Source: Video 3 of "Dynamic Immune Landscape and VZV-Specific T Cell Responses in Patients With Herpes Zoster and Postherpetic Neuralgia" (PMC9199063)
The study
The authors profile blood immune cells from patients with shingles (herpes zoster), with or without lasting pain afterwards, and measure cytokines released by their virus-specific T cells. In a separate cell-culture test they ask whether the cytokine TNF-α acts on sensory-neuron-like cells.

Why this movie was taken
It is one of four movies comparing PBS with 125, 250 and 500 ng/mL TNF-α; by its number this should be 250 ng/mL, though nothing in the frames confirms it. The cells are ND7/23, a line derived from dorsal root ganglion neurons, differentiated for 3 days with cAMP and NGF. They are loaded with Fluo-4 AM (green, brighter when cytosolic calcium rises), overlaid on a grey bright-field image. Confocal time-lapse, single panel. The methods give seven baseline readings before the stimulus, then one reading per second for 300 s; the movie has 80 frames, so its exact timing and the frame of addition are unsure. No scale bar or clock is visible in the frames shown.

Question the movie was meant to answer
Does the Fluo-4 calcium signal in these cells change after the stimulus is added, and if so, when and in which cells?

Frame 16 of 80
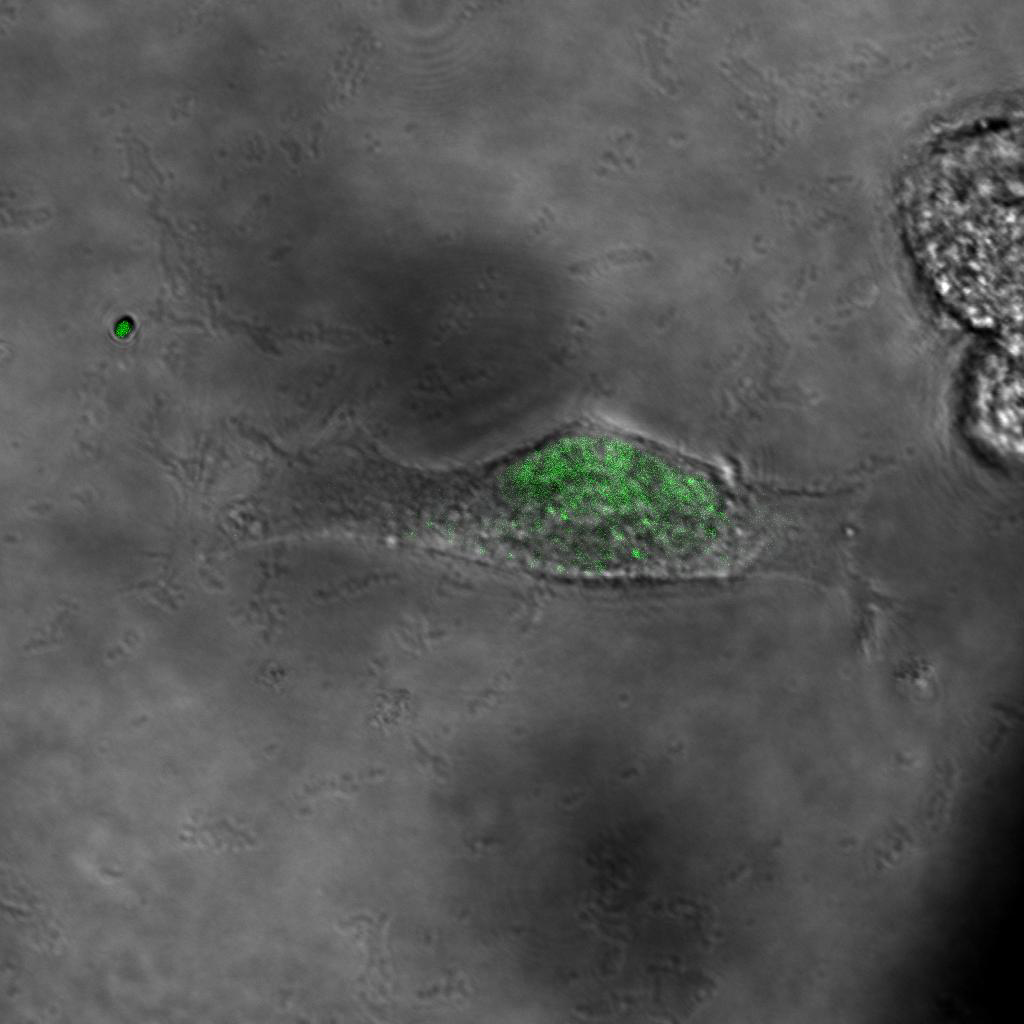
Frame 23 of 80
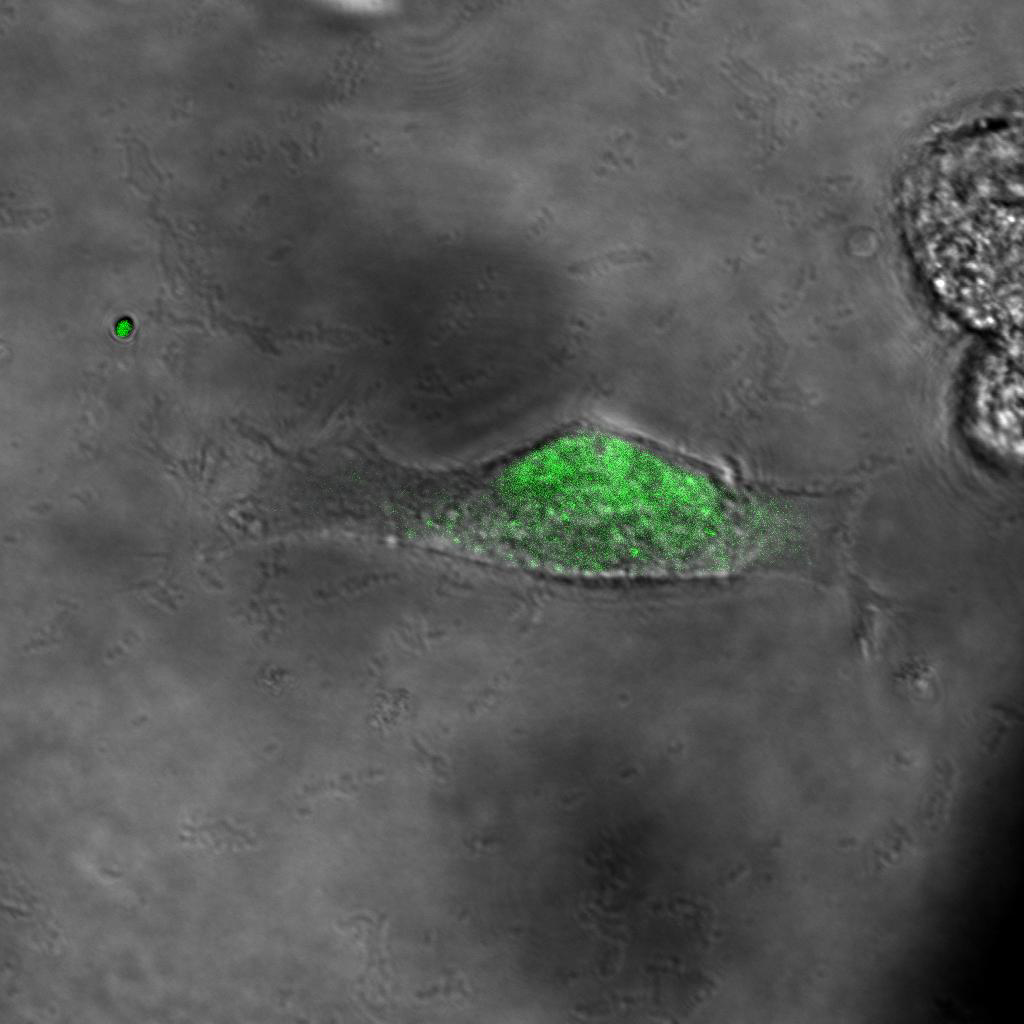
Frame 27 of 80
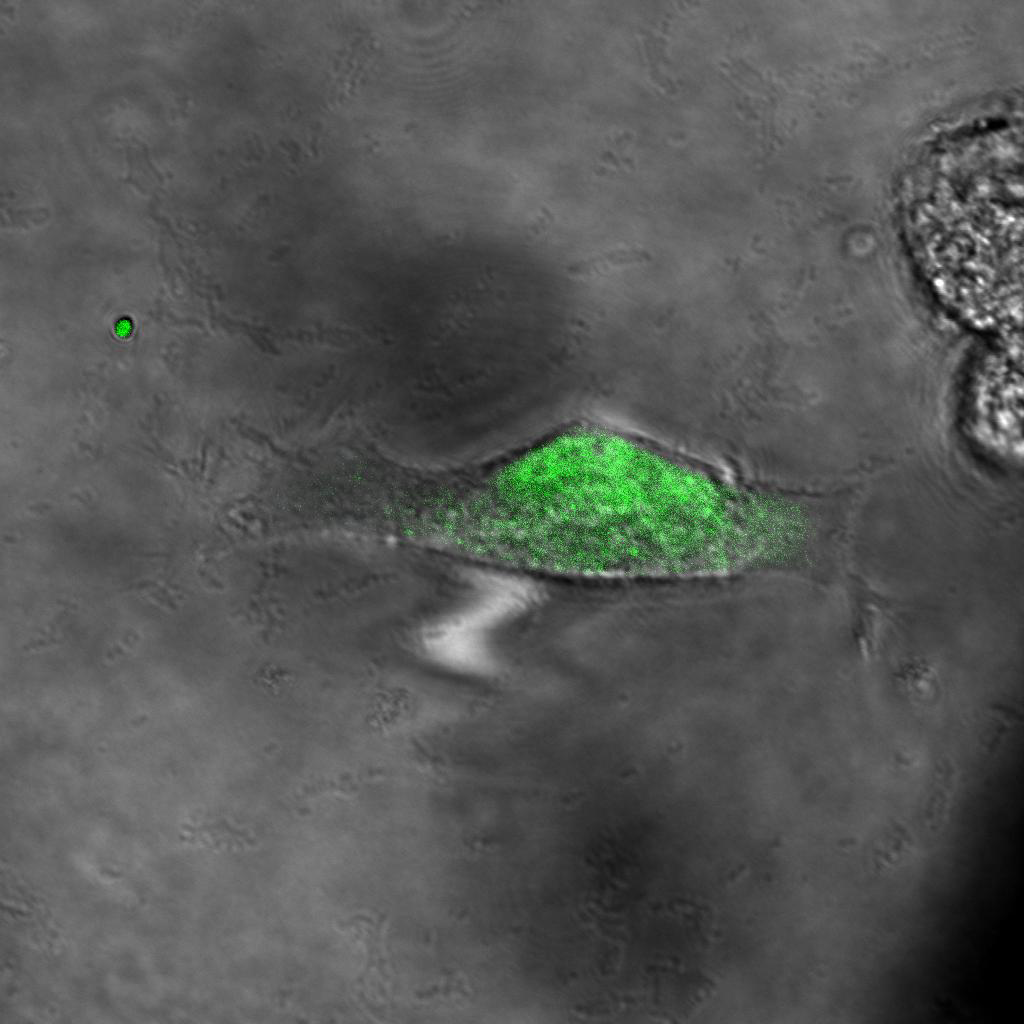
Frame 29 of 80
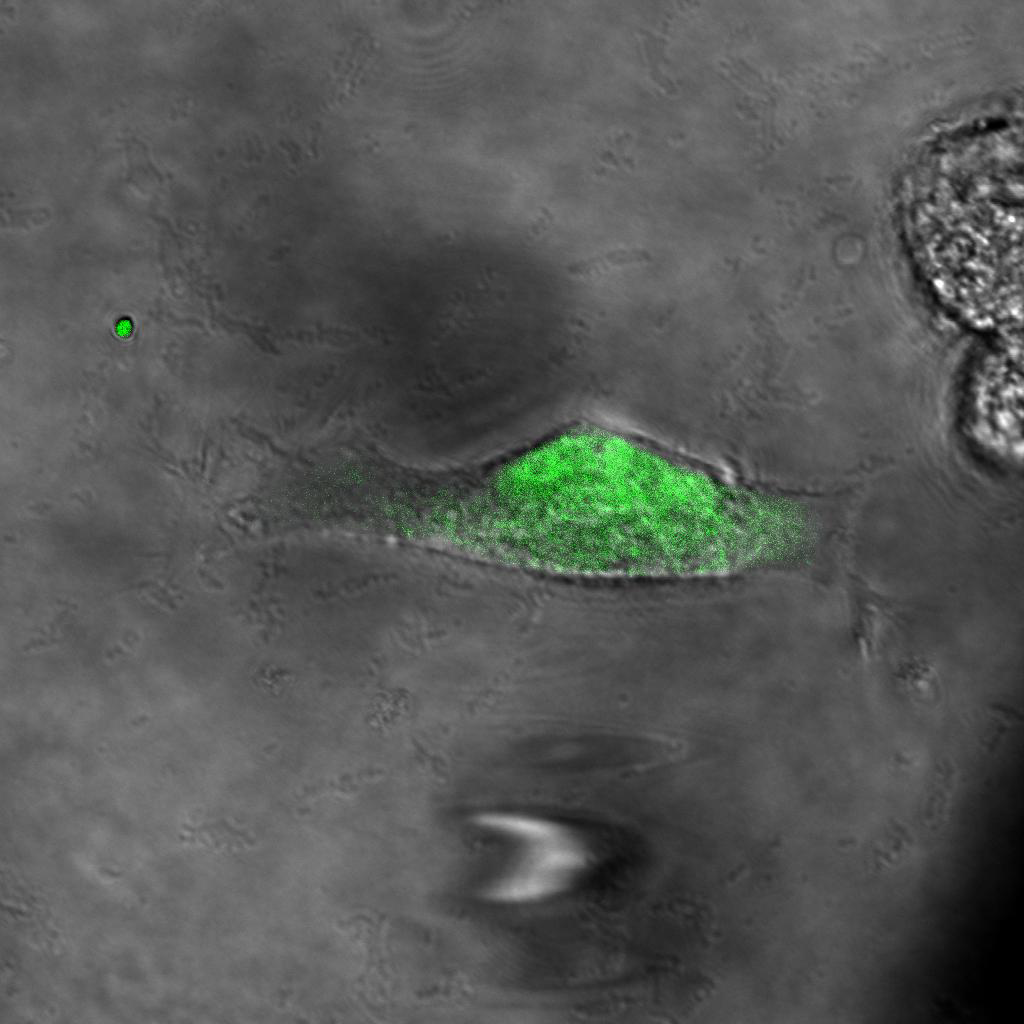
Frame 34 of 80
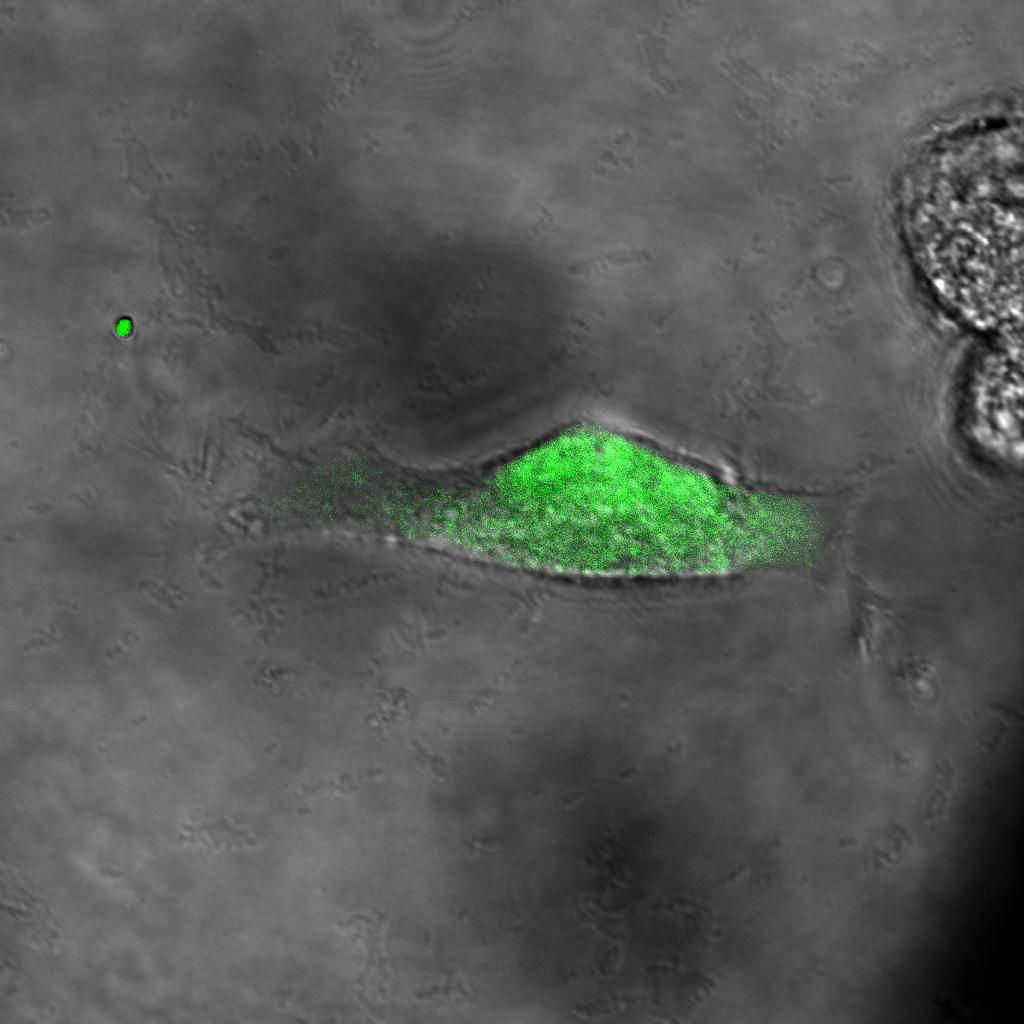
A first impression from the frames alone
One long calcium transient whose fall speeds up late instead of decaying exponentially. Seen: Fluo-4 climbs from about frame 10, is highest at frames 43-46, declines gently to about frame 60, then falls faster and reaches or passes below baseline by frame 80. Known: when a calcium drive stops, pumps and exchangers usually give a fall that is fastest first and then slows. Inference: a drive that outlasts the peak and then shuts off fits this shape. Candidates are slowly inactivating channels, store-operated entry that ends when the ER refills, or mitochondria returning calcium until empty. Display clipping near the peak could flatten the early fall, and the detection threshold could steepen its end, so the shape needs unclipped data. The PBS movie is described in the summary as having slow rises without recovery, so the recovery phase may separate the conditions better than the rise does.

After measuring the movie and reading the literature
Calcium fall pauses midway, then resumes
In one sensory-neuron-like cell the calcium signal fell quickly after its peak, nearly paused for about five frames, then fell again; a late speeding-up alone could come from the dye and the display, and what caused the pause is untested.

The untested part comes first: with one rendered movie and no time stamps, blockers or calibrated intensities, the cause of this calcium shape cannot be established.

What is seen is one large, slow Fluo-4 transient in 1 cell. Mean green excess rises from about 4 to 86 between frames 9 and 45 and is almost gone by frame 80. The first reader described a gentle fall to frame 60, then a faster one. In bright soma pixels almost free of clipping, it is fast first (5.1 units per frame, frames 46-54), nearly paused (1.6, frames 54-59), then fast again (6.6, then 5.5). The pause is in the left, middle and right soma, where the later fall is about as steep as the first. The real feature is a shoulder rather than a general late acceleration.

Dye and display matter. If peak calcium nearly fills the dye, implied calcium falls equally fast before and after the shoulder (0.131 and 0.138 per frame), and simulated exponential falls gave a steeper late slope in 83% of runs, but a shoulder in 1 of 2,000. The shoulder therefore needs a brief extra calcium source or a recording disturbance.

A disturbance is not excluded. A blurred shadow crosses the cell near the fastest fall and speeds up just as the fall resumes. A one-frame step at 76 lowers both this cell and its neighbour, making 'below baseline' doubtful. Against this, the shadow is in transmitted light, the fall continues after it passes, a fixed green particle keeps most of its signal, and scaling by shadow travel leaves the shoulder in place.

Repeats are poor. With one detector, the shoulder is clear in 1 of 4 testable cells (z 9.3), weak in 1 (Video 4 cell 19, z 4.5) and absent in 2. In the PBS movie no transient recovers, and Video 2 is too short. The recovery shape cannot be said to separate conditions.

The paper discusses rise and maximum only. Figure 6E shows a smooth 250 ng/mL decline, with a fast rise and slow fall unlike this cell. Tables 2 and 3 do not concern the assay. Shoulders on the descending limb are already described in rat sensory neurons and attributed to mitochondrial buffering (PMC3481352); decay plateaus and multi-peak responses are also known, as is TNF-alpha alone raising calcium in DRG neurons.

Verdict: a single-cell shoulder, most simply overlapping calcium events or mitochondrial return (about 0.5), with a recording or flow disturbance the main rival (about 0.3).

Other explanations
1. Display and dye nonlinearity alone on a single exponential calcium fall, about 0.15. For: enough for late acceleration; several Video 4 cells in a similar overlay are sigmoidal. Against: does not make the shoulder.
2. Movement, focus, laser, medium flow or uneven frame timing, about 0.3. For: a shadow crosses the cell, darkest at frames 65-66 (bright-field in cell 81.6 to 71.2), near the fastest fall at 63-64; its speed doubles as the fall resumes (about 26 px/frame over 54-59, 42 over 59-66); half-fall time correlates with shadow time across 75 blocks (r=0.70, confounded by dim edge blocks); step at frame 76; neighbour brightens slightly; timing unknown. Against: the shadow is in transmitted light and the microscope is inverted (established optics); green keeps falling after bright-field recovers by frame 75; using shadow travel as a crude clock, fall per pixel is still lowest in the shoulder (about 0.30, 0.06, 0.16, 0.19 for the four windows); in most columns steepest fall is at 62-64 while the shadow time spans 64-68; a fixed green particle loses only 10-15% (partly clipped).
3. A single prolonged drive that shuts off late (first reader's idea), about 0.05 as sole cause. Against: calcium was already falling fast at 46-54.
4. Bleaching as the sole cause: unlikely, since signal first rises about elevenfold and the particle persists; no insensitive dye was available.

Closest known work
Nearest: PMC3481352 (opened): rat sensory neurons; some depolarisation-evoked transients 'showed a shoulder or plateau of sustained Ca2+ elevation during the descending limb', attributed to mitochondrial buffering. Same: shoulder in the fall in sensory-type cells. Differs: brief high K+, calcium concentration measured, primary neurons. Left as new: only the setting (one ND7/23 cell in the movie taken as 250 ng/mL TNF-alpha).
PMC6709205 (opened): trains above 50 action potentials can give a plateau during decay in DRG neurons. Differs: GCaMP6s, electrical stimulus.
PMC5364547 (opened): veratridine gives slow, intermediate, rapid and multi-peak calcium profiles in DRG neurons. Differs: stimulus.
PMC9543404 (opened): TNF-alpha alone raises calcium in cultured DRG neurons, also in neuron-only cultures. Differs: 1 min application; decay shape not in the passages read.
PMC10880540 (opened): Fluo-4 intensity in sensory neurons needs careful calibration.
PMC5742109 (keyword read, no match; abstract): store-operated entry in DRG neurons.
Searches for ND7/23 with calcium or TNF showed no matching report.

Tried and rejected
Saturation as the whole cause: pixels with little clipping keep the shape. Single exponential with bounded offset: core rmse 8.3, lag-1 residual correlation 0.92. Shadow darkening as the whole cause: fall continues after it leaves. Uneven timing judged by shadow travel: does not remove the shoulder, but the shadow is not a calibrated clock. Focus by cell sharpness was unusable because it rises with the green. Video 4 frame 25 carries no green and has large image changes around it, so its rise was not used. Shot-noise calibration was spoiled by clipping. The simulation used a fixed noise level and one dye-curve family, so 1 in 2,000 is not a p value.

